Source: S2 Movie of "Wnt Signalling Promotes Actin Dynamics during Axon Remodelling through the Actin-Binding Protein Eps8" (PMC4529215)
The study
The authors culture dorsal root ganglion (DRG) sensory neurons from newborn mice or rat embryos (the species for this movie is not stated) and ask whether and how the secreted signal Wnt3a acts on the actin cytoskeleton of axonal growth cones, the motile tips of axons.

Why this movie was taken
It is the Wnt3a-treated member of a pair; the other movie shows a growth cone in control medium. Neurons were transfected with GFP-β-actin, put in Wnt3a medium two hours later and filmed live the following day (about 16 h of treatment according to the matching figure). Single panel, one channel in greyscale: brighter means more GFP-actin, which includes both filamentous and unpolymerised actin. Inverted Zeiss Axiovert 200 microscope with heated stage and CO2 chamber; one frame every 20 s for 3 min, 10 frames. There is no printed clock or scale bar. The authors measured the share of lamellar perimeter that protrudes and the speed of filopodia tips.

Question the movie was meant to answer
How do the lamella and filopodia of a growth cone behave over a few minutes in Wnt3a medium?

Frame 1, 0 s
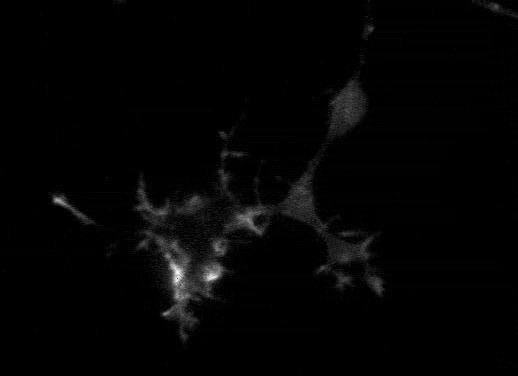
A sensory axon ends here in two branches, each tipped by a growth cone that steers by remodelling actin. The axon shaft passes through a swollen varicosity to a triangular branch point. One arm leads to a large, spread growth cone and the other to a smaller one with short, blunt protrusions.

In growth cones generally, actin assembles at the leading edge, pushing out lamella and filopodia, while myosin-driven retrograde flow carries it rearward; the edge advances when assembly outpaces flow. Microtubules fill the central domain and can follow stabilised protrusions. In other work, Wnt3a enlarges growth cones and reorganises their microtubules through Dishevelled and GSK3. After about 16 h of treatment, this movie tests how the actin edge behaves in an adapted state, not its first response.

The large cone has concentrated GFP-actin in its margins, brightest along one flank and in a patch opposite, around a dim interior that is probably the central domain. This suggests dense peripheral filaments, although thicker cytoplasm or folded membrane would also brighten. Small actin rings may be ruffles or lamellar loops. Filopodia project from its corners, and thin side processes rise from the connecting neurite. The varicosity and branch point are evenly dim, consistent with mostly unpolymerised actin. One frame cannot show which edges are advancing.

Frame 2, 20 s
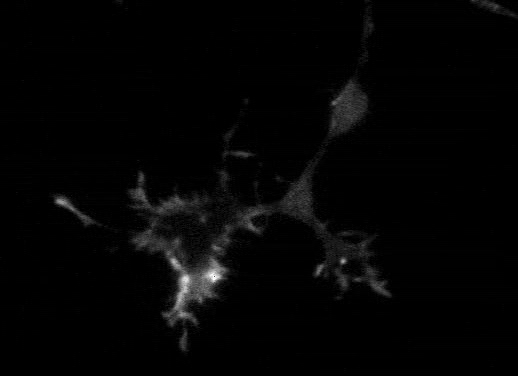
Both growth cones are rebuilding their actin edges within 20 s, so after about 16 h in Wnt3a the periphery remains dynamic. In the large cone, the margin facing the side processes has gained a ragged GFP-actin fringe where there had been separate patches, and the outer corner below it has broadened into a small lamella. Local actin assembly is the likely driver. The bright flank has meanwhile narrowed and shifted inward, which could reflect retraction, retrograde flow or folding. GFP-actin now bridges the gap between this flank and the opposite patch.

The small ring has lost its shape, favouring a transient ruffle or loop over a stable structure, while the larger loop beside the neurite persists. The distal filopodium reaches slightly farther, as does one side branch.

The smaller cone has lengthened an outer protrusion and gained a bright actin spot beside a dim gap. The varicosity and branch point barely change, so remodelling is concentrated in the growth cones.

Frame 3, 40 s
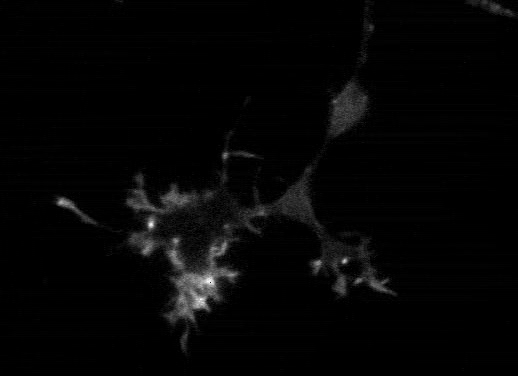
The large growth cone is converting a narrow actin-rich flank into a broad, ragged lamella. The flank's bright distal bar has dispersed, and GFP-actin now fills much of the notch between the distal corner and the bright patch opposite, which has also sent out a stout finger. New branched assembly could drive this advance. Because the bar dims as the sheet spreads, unfolding or redistribution of existing actin is also plausible, and total GFP-actin cannot separate them.

Protrusion is local. Facing the side processes, the fringe gathers into distinct lobes, while a compact actin focus appears between two outer lamellae, perhaps a ruffle or contracting bundle. The loop beside the neurite has opened into a straighter spike, so it too was transient.

The smaller cone extends its outer protrusion slightly and adds a side spike, while its opposite filopodia fade. Its actin spot persists, as does the club-tipped outer process, so some structures outlast this rapid edge turnover.

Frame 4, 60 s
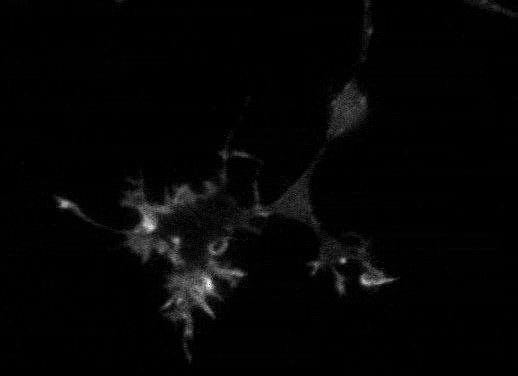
The large growth cone is now putting out discrete spikes from the lamella it has just spread. The distal sheet has become more even, and straight GFP-actin ribs run through its margin and project beyond it. This would fit branched filaments being gathered into parallel bundles, though retraction of the sheet between existing ribs could also expose them. The distal filopodium reaches farther and has thickened at its base, while the stout finger beside the bright patch has lengthened slightly.

The compact actin focus has widened into a bright bridge joining the two outer lamellae along a concave edge. That favours local assembly or a spreading ruffle over a shrinking bundle, although tension may shape the edge. Near it, the fringe gains another lobe, and on the opposite side a folded strand has opened into a hook, probably a ruffle.

The smaller cone has turned its outer protrusion into a bright-rimmed, pointed lamella, while its neighbouring protrusions thin. Its actin spot persists, and the varicosity and branch point remain steady.

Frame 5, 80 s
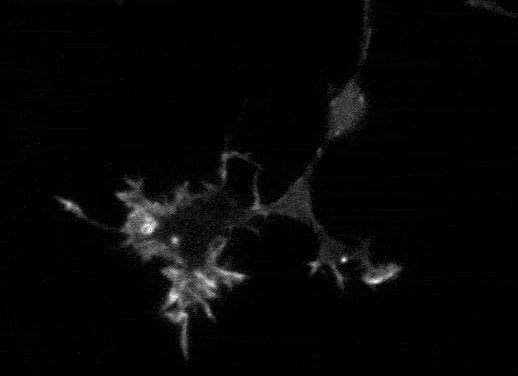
The large growth cone is advancing one edge while reorganising another. Between its two outer lamellae, the concave edge has filled with a GFP-actin sheet that now bulges outward beside the bright focus. This supports the earlier idea of local assembly or a spreading ruffle and argues against a contracting bundle holding the edge in. The adjoining lamella also extends a blunt finger, while the fringe facing the side processes withdraws into thinner spikes.

The distal sheet has broken up into thick radial ribs, with a gap near the base of the distal filopodium, and its bright patch has dispersed. Bundling of lamellar filaments and loss of the veil between existing ribs probably both contribute. The distal filopodium thins at its base but gains little length. The hook has straightened, so it too was transient.

In the smaller cone, the pointed lamella has spread into a broader crescent with actin concentrated along one rim, perhaps an unfolding ruffle. Its actin spot persists.

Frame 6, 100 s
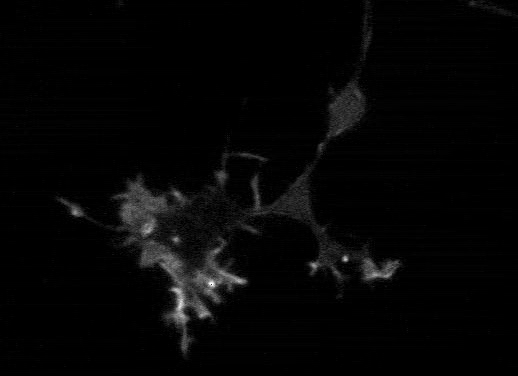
The large growth cone is filling in one lamella while drawing in part of another, so its regions are behaving independently. In the outer lamella nearest the side processes, the gaps between spikes have filled with an even GFP-actin sheet that leaves only short tips. Branched assembly between bundles is probable, though the dimming of the neighbouring focus means redistribution or an unfolding ruffle could contribute. The fringe closer to the neurite has withdrawn to an isolated streak.

The distal lamella has lost about a quarter of the actin-rich area along its outer flank, leaving a bright curved band leading to the distal filopodium. Retraction with folding or bundling would explain this. One finger becomes shorter and blunter, but the stout rib persists. A faint nub appears partway along the distal filopodium, possibly a new branch. Despite the local retraction, the cone's whole footprint is larger than 20 s before.

In the club-tipped process, actin condenses into a bead nearer the cone while the tip nearly holds its reach, suggesting rearward transport. The two side processes no longer appear joined, through lost contact or shifted overlap. The smaller cone's crescent becomes notched, but its actin spot persists.

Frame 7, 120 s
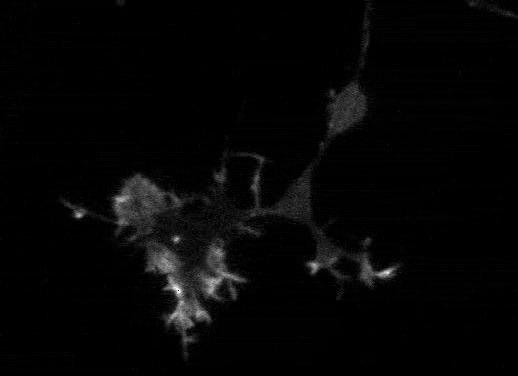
The large growth cone is rebuilding lamella between actin ribs that had been left bare, so the loss of its distal sheet was reversible within 20 s. GFP-actin now fills the cleft between the base of the distal filopodium and the neighbouring finger, while the bright curved band breaks up. Assembly between existing bundles is probable, with the band's actin perhaps redistributed as a fold opens. The outer lamella nearest the side processes has absorbed its spikes into a smooth, rounded edge, as expected when a veil advances between filopodia or the spikes retract.

The nub on the distal filopodium has grown into a short side branch, so this bundle can seed a second one along its shaft.

Elsewhere the cone loses ground: the second outer lamella narrows, and a gap opens beside the stout rib, which persists but thins. Proximal to that rib, a curved strand has become a rounded patch, probably a ruffle.

The club-tipped process shortens slightly as its bead moves inward, so rearward transport now accompanies retraction. The side processes appear joined again, favouring shifted overlap or brief contact loss. In the smaller cone, the crescent collapses into a bright bar and the long-lived actin spot disappears; thin, faint strands now nearly close a dark gap beside its former site.

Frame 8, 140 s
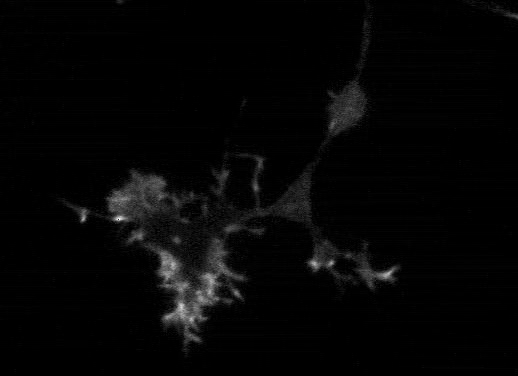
The large growth cone is rejoining its distal actin network while its second outer lamella keeps retreating. The gap beside the stout rib has filled, so GFP-actin again links the distal sheet to the neighbouring patch. This probably reflects renewed branched assembly, although actin from the dispersing curved band could have supplied it. The second outer lamella narrows further, leaving a small actin patch on the bare concave edge between it and the first.

The outer lamella nearest the side processes breaks its smooth edge into lobes and a short spike but still gains area, so it has lost uniformity, not the ability to spread. Nearer the neurite, a spiky fringe reappears around a dark, actin-poor area, either a hole in the sheet or a vacuole. The side branch of the distal filopodium lengthens into a distinct fork as the original tip dims and shortens.

A very bright focus forms where the club-tipped process meets the cone. Its bead is still out on the shaft, having moved only slightly inward, so the focus is probably local assembly or bundling, not the bead's arrival. In the smaller cone, the bright bar forks at its tip, a second actin spot appears near the base, and thin strands now fully enclose the dark gap.

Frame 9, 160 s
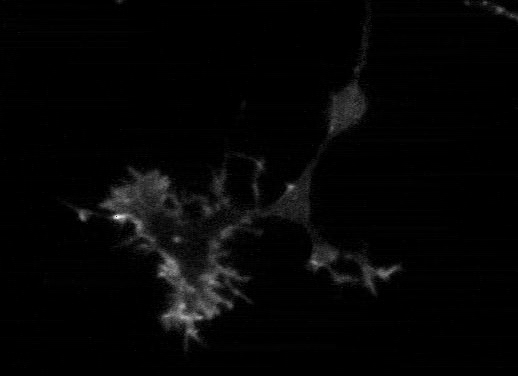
The large growth cone is spreading at two margins while a continuous actin band lines the bare concave edge between its outer lamellae. The outer lamella nearest the side processes pushes out a pointed lobe alongside the club-tipped process, and the distal sheet fills in toward the neurite, with long, straight spikes splaying from it, so veil and bundles are growing together.

The bright focus at the base of the club-tipped process has extended into a curved GFP-actin band that reaches the second outer lamella, taking in the small patch that stood there. The bead stays out on the shaft, which again favours local assembly or bundling over its arrival. Concave edges often carry contractile actomyosin cables, but a folded remnant of retracted lamella would look similar, and myosin is not labelled. Another bright bar runs along the distal margin at the base of the forked filopodium, whose newer branch keeps lengthening.

Nearer the neurite, the actin streak joins a scalloped margin, while the dark area's fringe loses definition. A bright actin spot appears at the edge of the branch point, close to where a faint wisp stood at 0–40 s, perhaps a site of repeated protrusion. In the smaller cone, the second basal spot is lost and a new spike extends, while the forked bar persists.

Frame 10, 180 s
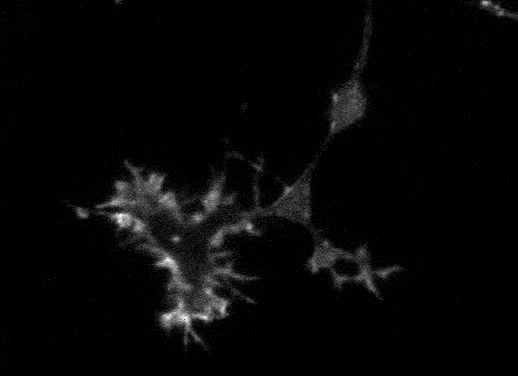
The large growth cone is trading even lamella for separate actin lobes and spikes while its outline holds or grows slightly, so actin is being reorganised inside an edge that is not collapsing. In the outer lamella nearest the side processes, the GFP-actin sheet breaks into lobes with dimmer clefts, and the neurite-facing margins condense into thick patches. Local veil loss, ruffling or bundling would each explain this, though a brighter, slightly sharper frame exaggerates the contrast.

The concave band becomes unevenly bright: its focus spreads into two patches, joined by a dimmer strand to a bright bend. That weakens the case for a uniform, stable actomyosin cable. Actin thickens further along the distal margin, with clefts between the neurite-facing spikes. The newer branch of the distal filopodium lengthens as the original one shortens, and their fork has been drawn toward the cone since 120 s, as rearward flow or veil filling would do.

The branch-point spot dims as a faint, thin process appears beside it. This lies where the wisp of 0–40 s stood, so it may be a re-extended filopodium instead of a new branch. The smaller cone's dark gap stays enclosed, now with a brighter rim.

Over three minutes, the large cone's footprint grew by roughly half, although its distal tip barely advanced; attributing this to Wnt3a needs more cells.

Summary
A growth cone moves by balancing actin assembly at its edge against retraction and, in growth cones generally, rearward flow. Here, after about 16 h in Wnt3a, two growth cones on one branched axon kept rebuilding their GFP-actin margins while the varicosity and branch-point body changed little. The large cone gained more edge than it lost, and its footprint grew by roughly half in three minutes. A dense actin flank at 0 s became a broad distal lamella by 40 s. The sheet then resolved into ribs, losing veil at 80–100 s, refilling at 120–160 s and gathering into a thick distal band with spikes by 180 s. The outer lamella nearest the side processes spread from thin strands to a wide sheet by 100 s, then became lobed but kept spreading. The second outer lamella grew from 20 to 100 s and narrowed at 120–140 s; a patchy actin band later lined the concave border beside it. The smaller cone formed a crescent by 80–100 s, collapsed it at 120 s and ended with thin spikes. Branched assembly, bundling and folding probably all contribute, but total GFP-actin cannot separate them.

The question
Over three minutes in Wnt3a medium, lamellae protrude and retract locally and asynchronously, veils and filopodia interconvert, and protrusion wins overall. The clearest frames are 0–40 s (distal spreading), 80–120 s (veil loss and refilling, with outer-lamella expansion) and 140–180 s (lobing beside lengthening spikes). The distal filopodium gives back over half the reach it gained by 60–80 s, while a side branch that budded at 100–120 s lengthens, and the neuron does not visibly advance. In the control movie, a cone full of spiky bundles rearranges within a footprint that varies by about 7%. By a rough outline criterion, about 18–20% of the Wnt3a cone's outline moves out per 20 s against 6–12% moving in; the control gives 6–7% and 5–8%. These figures are not the authors' measure (19.58% lamellar protrusion and 0.031 µm/s filopodium velocity in their control legend), the two cones differ in form, and neither movie has a scale. The contrast fits livelier lamellae in Wnt3a, but one cell each cannot show that Wnt3a causes it. Lamellipodia of untreated DRG neurons have been reported to cycle with a period of about 87 s [PMC4713067], so local protrusion and retraction on this timescale is not itself a sign of Wnt3a, and 20 s sampling misses faster filopodial reversals.

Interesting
First, a bead in the club-tipped process moves from near the tip toward the large cone until about 140 s, then nearly stops, while the process dims and retracts. Retrograde flow or transport could carry it, or it could be a moving varicosity. I am confident of the displacement, not the mechanism. Faster imaging with a membrane marker, plus myosin II or dynein inhibition, would test this.

Second, a small actin spot stays in place within the large cone's dim interior from 60 s, when it caps a strand, to 180 s, while the edges turn over. It could be an adhesion, a podosome-like structure or an aggregate. Its persistence is clear; its identity is not. The control cone also carries a central spot from 40 s, so such spots need not depend on Wnt3a. Paxillin or cortactin labelling and FRAP would help.

Third, in the smaller cone a spot stays put from 20 to 100 s beside a dark gap and disappears at 120 s. Actin encloses the gap at 20–40 s, leaves it open at 60–100 s and nearly closes it at 120 s, then encloses it from 140 to 180 s. That favours a space bridged by shifting protrusions over a stable vacuole, although an actin-poor domain remains possible and the link to the spot is tentative. Membrane and microtubule labels would distinguish them.

